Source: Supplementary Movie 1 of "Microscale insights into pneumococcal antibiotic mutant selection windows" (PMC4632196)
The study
The authors expose the antibiotic-susceptible bacterium Streptococcus pneumoniae to different classes of antibiotic at inhibitory concentrations, and follow growth, gene expression, survival and resistance in bulk cultures and in single cells.

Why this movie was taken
It follows single cells under drugs classed as bacteriostatic in this species, to relate bulk optical density measurements to what happens at the microscale. Strain D-PEP22 (D39 derivative carrying luciferase, which is not imaged here) sits on 10% polyacrylamide slides made with growth medium and soaked in antibiotic. Four panels: erythromycin (ERY, top left, 0.068 µg/ml), chloramphenicol (CHL, top right, 1.5 µg/ml), tetracycline (TET, bottom left, 0.32 µg/ml), rifampicin (RIF, bottom right, 0.026 µg/ml). Doses are "F10" levels, defined as limiting the optical density increase to tenfold in 10 h, some adjusted for the slide. Phase contrast only, no fluorescent marker. 37 °C, one image every 10 min for 20 h; the printed clock (h:min) runs from 01:00 to 21:00, counted from the start of cultivation. Scale bar 5 µm. The no-drug control is in another movie.

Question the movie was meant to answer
How do individual cells grow, divide and change shape under each of these four drugs, and how much do cells within a panel differ?

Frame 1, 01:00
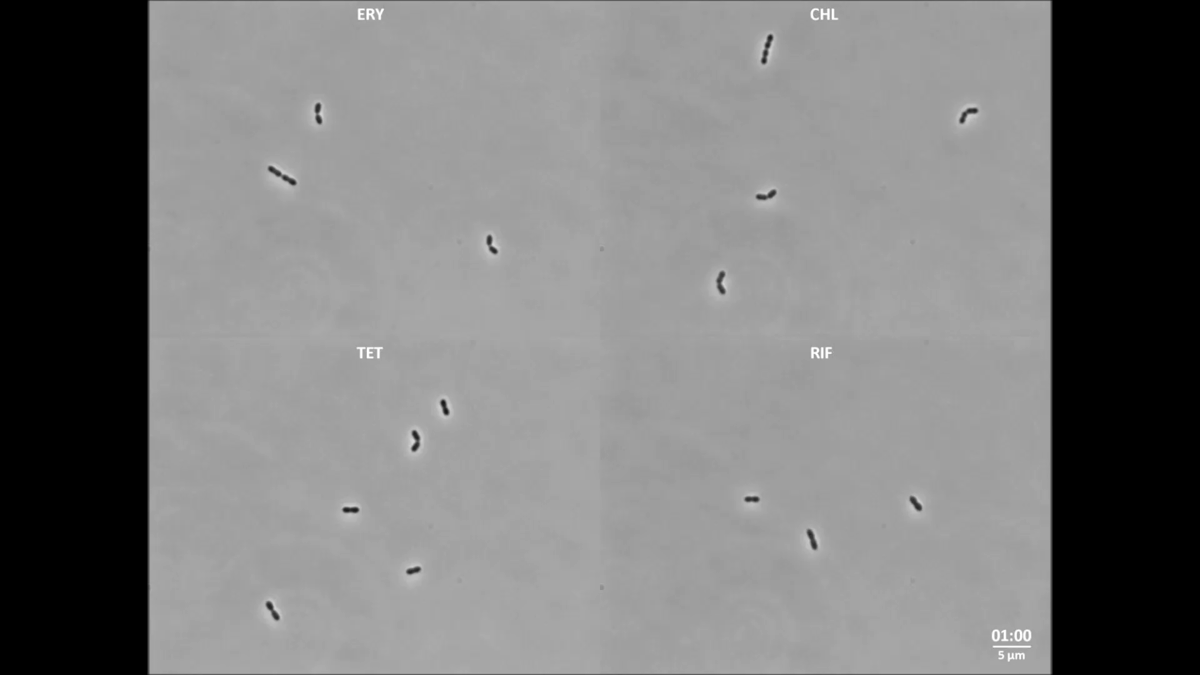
Streptococcus pneumoniae is an ovoid coccus that builds new wall at midcell, where the FtsZ ring guides both peripheral elongation and the septum. Successive divisions run in parallel planes, so daughters stay joined end to end as diplococci or short chains until wall hydrolases such as LytB separate them. Growth depends on a steady supply of new protein, and all four drugs limit it. Erythromycin (exit tunnel) and chloramphenicol (peptidyl transferase centre) act on the large ribosomal subunit, tetracycline stops tRNA entering the A site on the small subunit, and rifampicin blocks RNA polymerase, cutting off mRNA and rRNA. At these partly inhibitory doses, the test is how far each cell can still grow, divide and keep its shape and integrity.

At 01:00 each panel holds only three to five separate founders, mostly diplococci, with a four-cell chain under erythromycin and another under chloramphenicol. Midcell constrictions show that they were caught at various stages of division, and bent pairs are still attached at their poles. All are uniformly phase-dark, so their cytoplasm is dense and none has visibly lysed. No drug-specific shape is evident yet, and one frame cannot show whether they are growing. Their differing starting stages may contribute to later variation.

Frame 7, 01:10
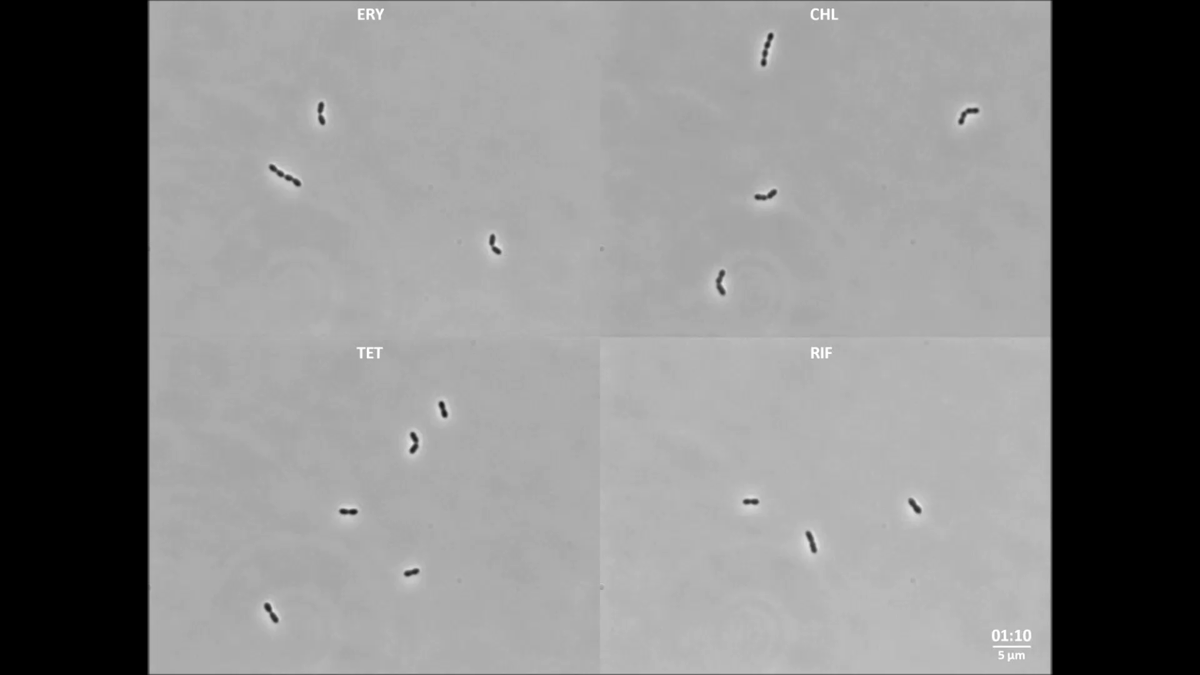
Every founder is already growing, and ten minutes is enough to show it, although not to rank the drugs. The dark cell area of each erythromycin and chloramphenicol founder rises by about 8–13%, while tetracycline and rifampicin founders gain about 3–8%. The two four-cell chains lengthen visibly, and the constrictions between cells in the erythromycin chain become easier to see. This fits continued wall insertion and septation at midcell, using proteins and ribosomes made before the drugs took full hold, plus whatever synthesis these partial doses still allow. A small focus change could also sharpen those constrictions, so I would not count it as a completed division.

No new separate cells appear, and none has lysed: every cell stays phase-dark, and the bent pairs remain joined. Pneumococci are non-motile, so the shared shift within panels is stage drift. If growth were spread evenly, a tenfold increase in 10 h would mean one doubling in about 3 h, or about 4% per frame. Most founders exceed that here, so inhibition has probably not reached its full depth.

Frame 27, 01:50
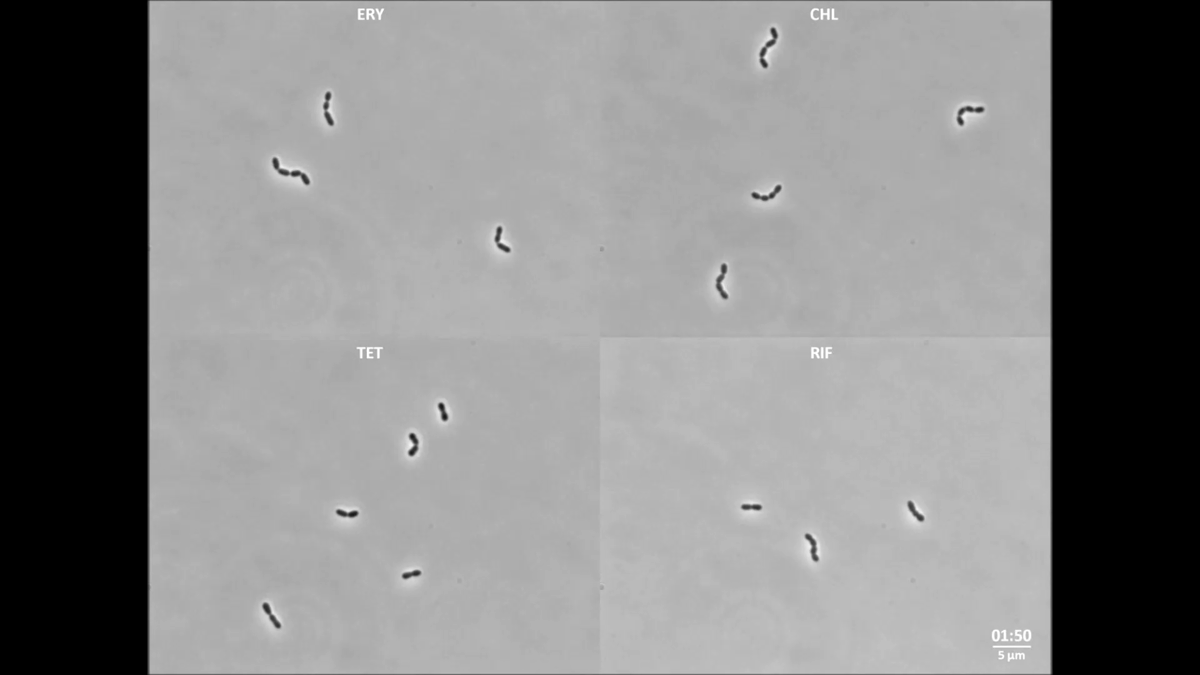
All four populations are still growing and dividing, so these doses slow pneumococci rather than stop them. Under erythromycin and chloramphenicol, most chains gain roughly a third in length over 40 min. Constrictions deepen at midcell, resolving several chloramphenicol diplococci into about four linked units. The two four-cell chains also buckle at their septal junctions, probably because the elongating chains are confined by friction with the gel and bend where the cells hinge.

Growth is also clear under rifampicin, where the middle cell pair lengthens, bends and gains constrictions. Tetracycline varies most: the lowest pair elongates distinctly, while the uppermost barely changes, perhaps reflecting differences in cell-cycle stage or residual translation.

This pace, near a doubling in 100 min, is faster than my evenly spread estimate, which suggests that inhibition is still developing or that the limitation comes later. Daughters remain attached, and none lyses or visibly swells. Septation is therefore outpacing separation, though chaining can also occur without drug.

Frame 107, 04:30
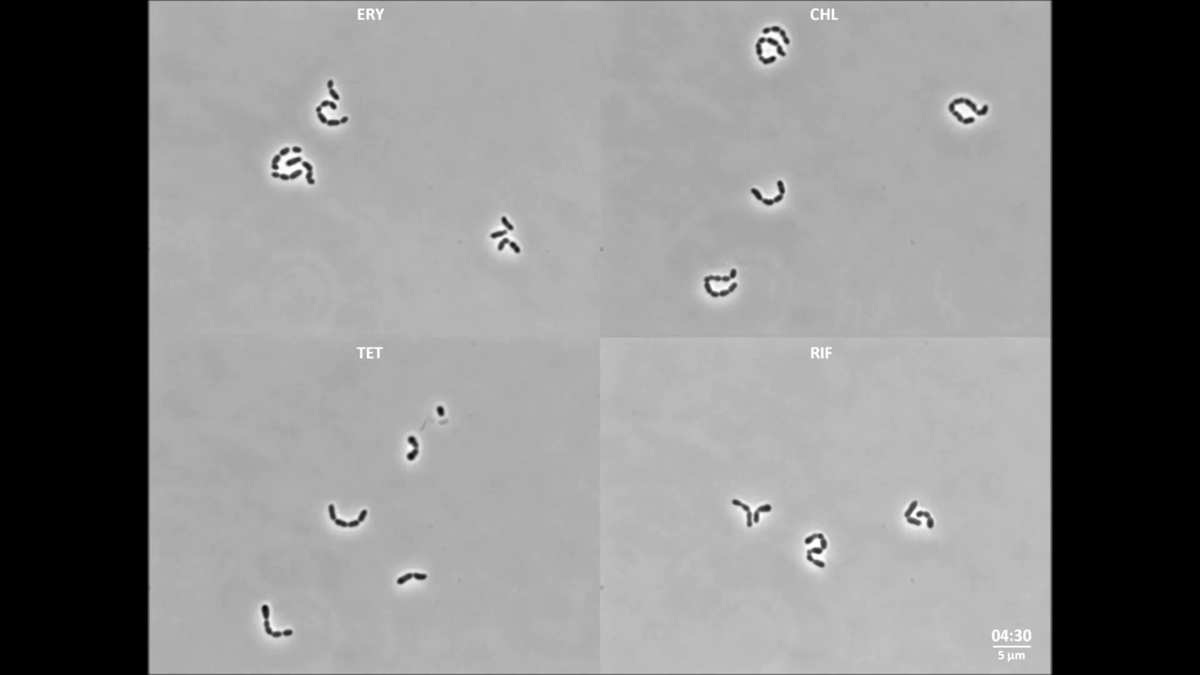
Growth continues under all four drugs but has slowed under three of them, and sister lineages are diverging, most sharply under tetracycline. There, the uppermost pair barely lengthened: one of its cells swelled into a round body by 03:10, then lysed between 03:40 and 04:00. It lost its phase-dark contents and left a pale ghost, while its sister stayed dense. A cell that adds volume without septating may strain its wall, and hydrolases such as the autolysin LytA could then open it. In the lowest chain, one end cell stays thick and undivided while its sisters have divided, and the pair beside the lysed cell is thick and nearly static. Unequal residual translation or prior damage could explain this.

Erythromycin chains and most chloramphenicol chains have roughly doubled over 160 min. Chloramphenicol daughters mostly stay joined, curling into loops, although one chain lags at about four cells. Erythromycin chains instead break into short segments, and rifampicin's slender cells splay apart, so daughter separation now proceeds in both, unlike at 01:50. Rifampicin cells have slowed least, and the left group nearly tripled in area. That fits a delayed effect, because existing transcripts and ribosomes can support growth after transcription falls.

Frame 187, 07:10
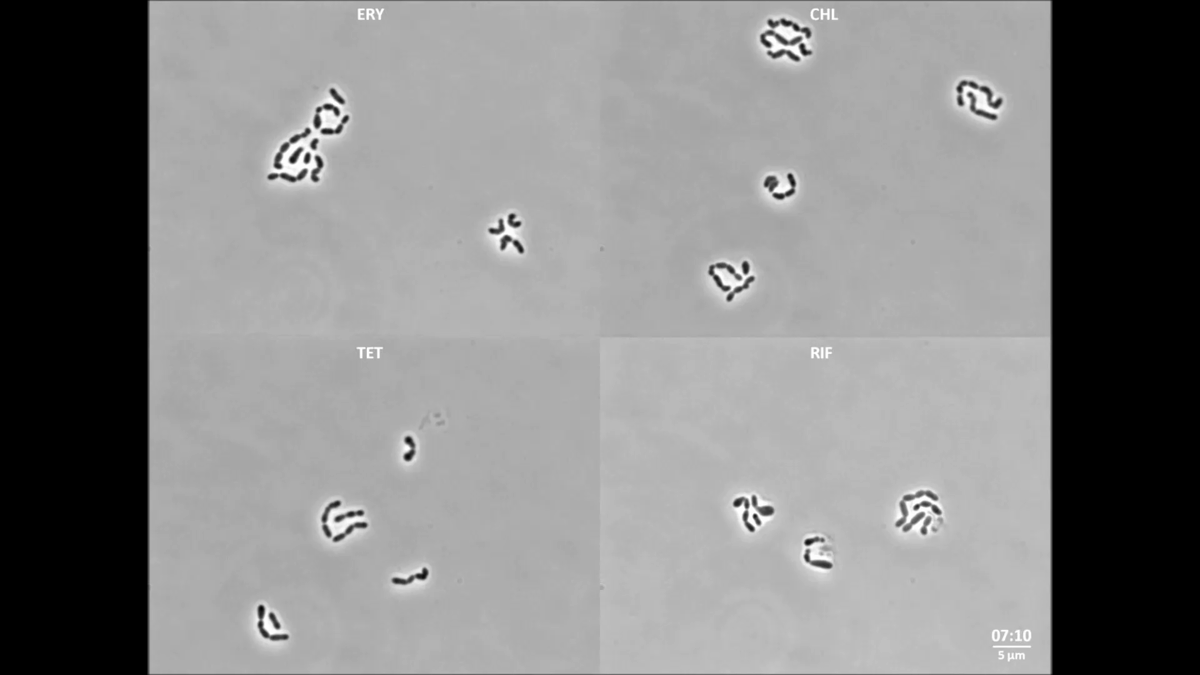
Death now joins growth within the same microcolonies, most clearly under rifampicin. There, the central group lost two thickened cells one after the other between 06:00 and 06:40, leaving pale ghosts beside dense survivors, one of them long and thick. The left group contains a bulbous cell that has not lysed. The right group more than doubled, yet has a pale, emptied cell at its edge by 07:10. Falling transcription probably unbalances wall synthesis and hydrolysis: a cell that keeps adding mass but cannot septate normally would thicken, and autolysins such as LytA could then open it. Phase contrast cannot identify the enzyme.

Under tetracycline, the sister of the first lysed cell fades between 06:10 and 06:40, so that founder lineage is extinct. Its thick neighbours stay dense but nearly static, while the central chain roughly doubles.

Erythromycin also loses its first cell: the small end cell of the upper chain disappears between 06:00 and 06:10, leaving a faint speck, while its neighbours keep dividing. By 07:10 the two larger erythromycin founders have grown into contact. Chloramphenicol shows no visible lysis, although the lagging chain and the lowest one each carry thickened end cells. Net growth can therefore conceal arrest and death.

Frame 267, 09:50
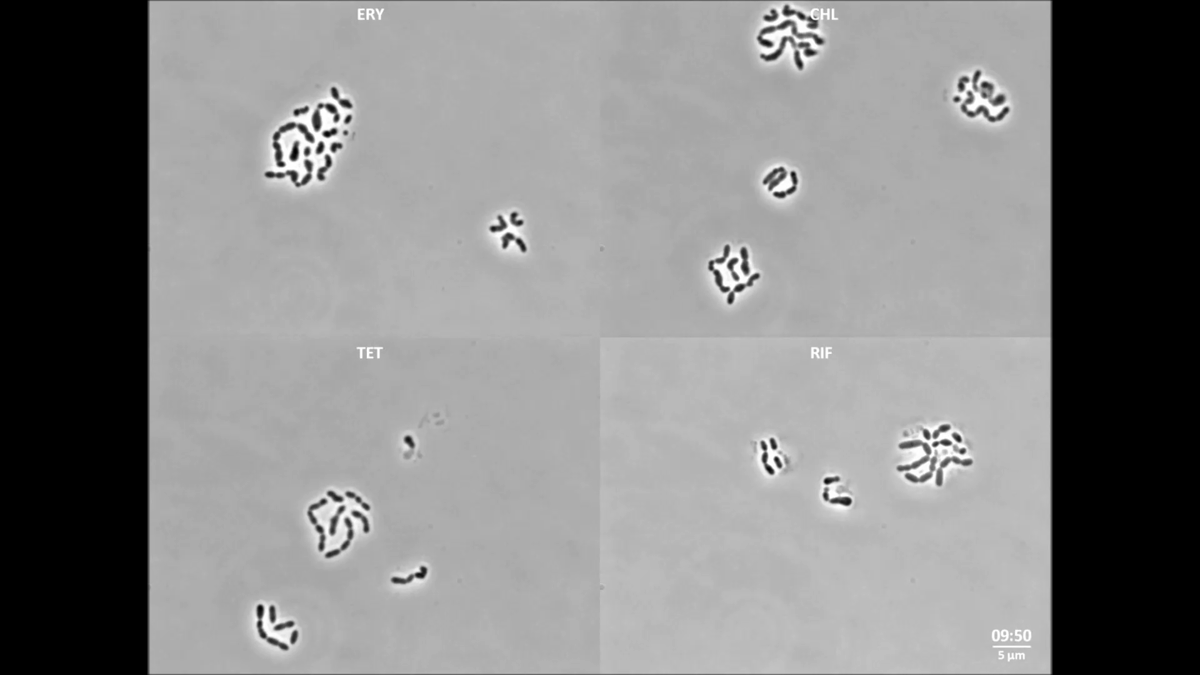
Thickening is proving to have different outcomes. Under rifampicin, the left group's bulbous cell half-emptied by 08:30 and was debris by 09:00, after a neighbour had already lysed by about 08:00. The slender survivors barely grow, and the central group is nearly static. The right group instead doubles, with long cells, then loses a long cell along one edge between 09:40 and 09:50. That fits growth outrunning septation and wall repair, though the cause of lysis isn't visible.

Under tetracycline, one of the thick, static pair lysed between 08:30 and 09:00, while the central chain roughly doubled. Arrest thus preceded death there, yet the equally static chain nearby survives.

Under chloramphenicol, by contrast, the lowest chain's thick end cell elongated and constricted, so thickening can be a delayed division. In the right chain, an end cell shrinks to a dense dot beside faint debris between 09:30 and 09:40, this panel's first lysis. Under erythromycin, the two joined founders expand as one large colony while the small one stalls. A cell at the large colony's edge lysed between 07:50 and 08:00, leaving a dense dot and debris. Such uneven output under a shared dose probably reflects lineage differences in physiology.

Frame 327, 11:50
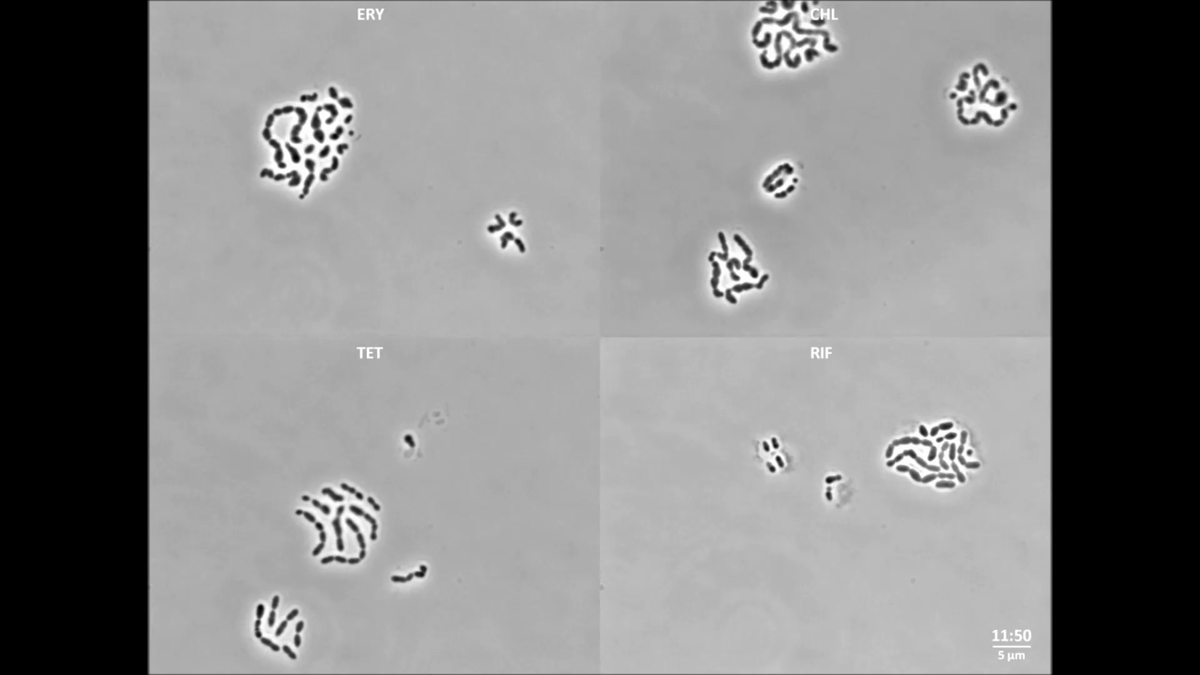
Lysis and growth are now concentrating in different lineages, so a few productive families increasingly account for each panel's biomass. Under rifampicin, the central group's long, thick cell dims at 10:00 and is a pale ghost by 10:10, with only a few small cells surviving beside it. The left group also loses a cell: the middle one of its chain pales at 11:10 and is gone by 11:20, leaving four that do not expand. The right group outgrows its earlier losses, and its long cells lengthen and constrict into curved chains, so residual transcription there probably still supports septation.

Chloramphenicol loses a cell of the lagging chain between 10:20 and 10:30, leaving faint debris and a small dense remnant. In the right chain, one cell swells into a dark, rounded body without lysing, suggesting misdirected wall growth, while the other two chains extend.

Under tetracycline, the central colony keeps dividing and the lowest grows modestly, but the static chain and lone cell persist. Erythromycin's large colony expands slowly beside its dense, arrested neighbour. Arrest and lysis therefore remain separable outcomes.

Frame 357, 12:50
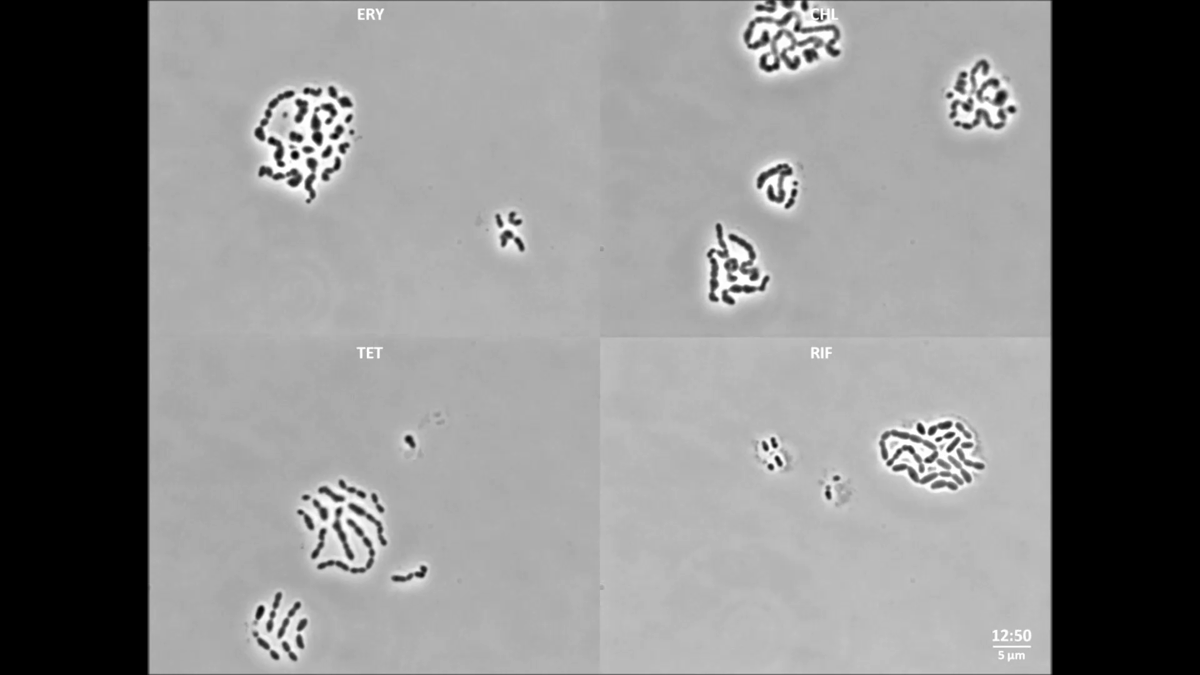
Neither arrest nor earlier lysis predicts a whole lineage's fate. Under erythromycin, stalled and growing cells die almost together: the small, stalled colony loses a thick cell pair from one side between 11:50 and 12:00, leaving faint debris. In the interior of the large, growing colony, part of a chain empties over the same step, and a club-shaped cell nearby shrinks to one round, dense remnant by 12:10. Survivors in the small colony stay static, while the large colony still expands.

Under chloramphenicol, the lagging chain recovers: after losing a cell earlier, its remaining chain elongates, then abruptly buckles open between 12:30 and 12:40. The growth is gradual; the sudden bend is probably stored compression released when the gel's grip or a cell contact gives way. The swollen cell in the right chain still hasn't burst.

Under rifampicin, the central group's thick cell pales from 12:10 and is gone by 12:50, leaving two small dense remnants, and one of the left group's cells is halved. The right colony's chains keep lengthening and bowing outward. Tetracycline's lowest colony also grows, but debris beside a thick edge cell suggests a neighbour lysed. Ribosome content, residual synthesis or accumulated wall damage could differ between these lineages; phase contrast cannot tell which.

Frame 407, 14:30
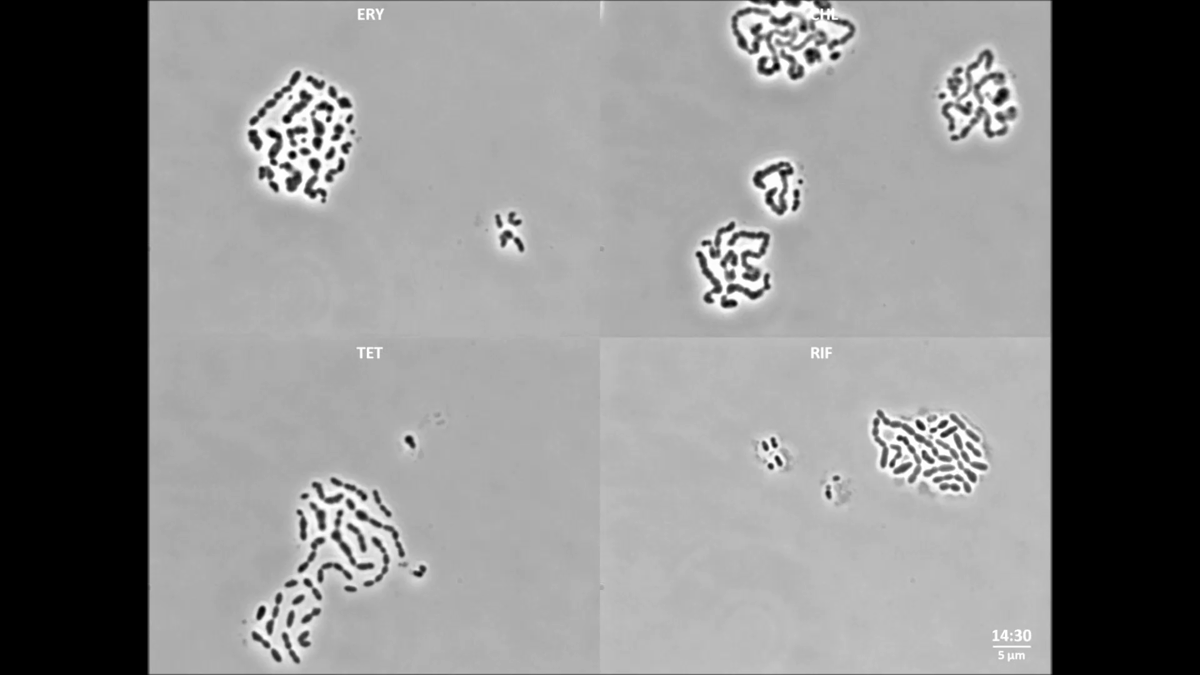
Long arrest has now ended in death for tetracycline's static chain. Most of its cells lost their dense contents between 13:30 and 13:40, leaving faint debris and a small curled remnant. The central colony's edge had just grown up against it, so contact or autolysins from neighbours could have contributed, but wall damage accumulated during arrest would explain it too. The central and lowest colonies keep growing and meet by about 14:10, while the lone thick cell persists.

Rifampicin's right colony turns over as it grows: its long chains resolve into shorter, separate rods, so septation and daughter separation continue, while a long cell on its lower edge is emptied between 14:00 and 14:10. Its outer loop opens into a sharp kink by 14:10, probably releasing growth-driven compression. The two small groups remain static.

Chloramphenicol's chains lengthen and fold while mostly staying joined. The upper colony loses part of one chain end between 13:40 and 14:00, leaving a pale ghost beside a dense cell. The right colony's swollen body stays dense and is constricted into two lobes by 14:30, so it has probably divided late rather than simply arrested. Erythromycin's large colony expands, bowing a peripheral chain outward; its small neighbour is unchanged. Bulk density would mostly register these few growing lineages.

